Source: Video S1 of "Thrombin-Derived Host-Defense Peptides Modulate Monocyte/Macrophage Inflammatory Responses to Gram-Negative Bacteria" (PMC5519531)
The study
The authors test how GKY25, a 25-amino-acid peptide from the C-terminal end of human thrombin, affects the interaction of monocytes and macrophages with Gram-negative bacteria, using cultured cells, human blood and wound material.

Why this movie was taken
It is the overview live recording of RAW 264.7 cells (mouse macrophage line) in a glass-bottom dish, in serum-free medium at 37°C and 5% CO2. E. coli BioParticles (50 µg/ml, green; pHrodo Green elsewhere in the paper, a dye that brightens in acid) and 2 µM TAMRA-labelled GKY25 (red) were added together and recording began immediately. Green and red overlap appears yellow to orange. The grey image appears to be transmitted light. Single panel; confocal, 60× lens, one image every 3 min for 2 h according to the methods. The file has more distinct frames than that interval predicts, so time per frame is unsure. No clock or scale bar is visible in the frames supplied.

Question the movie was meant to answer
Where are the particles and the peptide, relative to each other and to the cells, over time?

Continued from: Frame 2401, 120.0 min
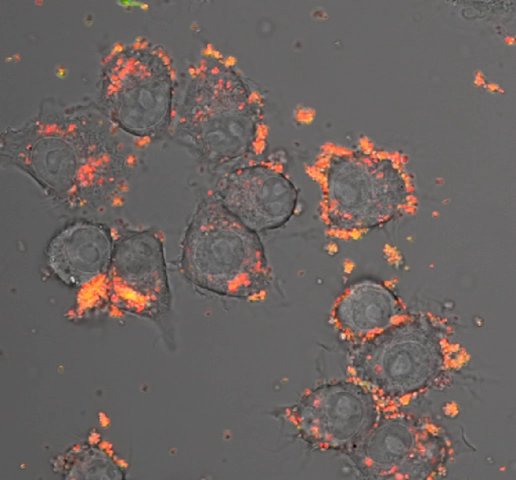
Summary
RAW 264.7 macrophages probe with filopodia and ruffles, bind aggregates that reach them and internalize some of this cargo. TAMRA-GKY25 already coated most particles at 0 min, while both lay outside the cells, so association did not require uptake. Double-labelled aggregates kept arriving, probably by settling, and touched several cells by 6 min. The first likely engulfment came early: a membrane flap formed around small cargo at 12 min, and by 15 min one piece lay inside that cell's outline, where it stayed, out of view only at 30 min, until at least 78 min. Small specks appeared within several outlines by 30 min. The clearest uptake came between 33 and 45 min, when a large central macrophage drew a whole aggregate from its edge toward the nucleus; the cargo stayed there as the cell changed shape, through 120 min. From about 72 min, surface binding outpaced uptake in some cells: the isolated macrophage became ringed with aggregates and held few specks inside until about 100 min. Another cell held aggregates at its flank from 6 min yet gained many internal peptide-rich spots only from about 90 min. By 120 min most cells had peptide-rich spots within their outlines and double-labelled material at their edges. Some docked pieces came away, so binding was partly reversible.

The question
The movie answers this partly. Particles and peptide are together outside the cells at once (0 min), meet the macrophages together (6 and 15 min) and accumulate together on their surfaces (72 and 120 min). Peptide-dominated spots also collect within outlines, often beside the nucleus (72 and 120 min), and the 33–45 min sequence supports joint entry of one aggregate. Whether particles remain with the peptide inside is unclear, because their signal fades there. A single plane cannot always separate engulfed from surface cargo, and particle brightness did not report acidification reliably. Without a peptide-free condition, the movie cannot show that GKY25 causes aggregation or increases uptake; in other work GKY25 killed bacteria without aggregating them (PMC7076200).

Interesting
1. Captured cargo lost particle signal while keeping TAMRA. In the large central cell the particle-to-peptide ratio halved within one 3-minute step at entry (0.29 to 0.13) and then stayed nearly flat, while an outside clump drifted only from about 0.55 to 0.32 between 24 and 120 min. Quenching, energy transfer or degradation could explain the step. Confidence is high for the change at entry, low for the cause; a peptide-poor particle that dimmed inside the isolated cell argues that energy transfer is not the whole story. Test with bafilomycin, acceptor photobleaching and a pH-insensitive particle dye.

2. Neighbouring macrophages differed in timing: the large central cell took in a whole aggregate within about 10 min of contact, while two cells carried surface aggregates for tens of minutes before specks collected inside. Aggregate size, tethering or phagocytic readiness may limit engulfment after binding. Confidence is high for the contrast, low for the mechanism. Test with 3D imaging, outside-only quenching, an actin reporter, cytochalasin D and size-sorted aggregates.

3. Coating was uneven: particle-rich, peptide-poor pieces appeared from about 24 min. One rod was gone within 3 min, but another particle stayed on the isolated cell from 36 min and dimmed just inside its outline by 81 min, so attachment does not need detectable peptide. Peptide may run low or bind only some envelope surfaces. Confidence is high for uneven coating, low for any effect on retention. Test by titrating peptide, using envelope-altered particles and tracking coated and uncoated particles together.

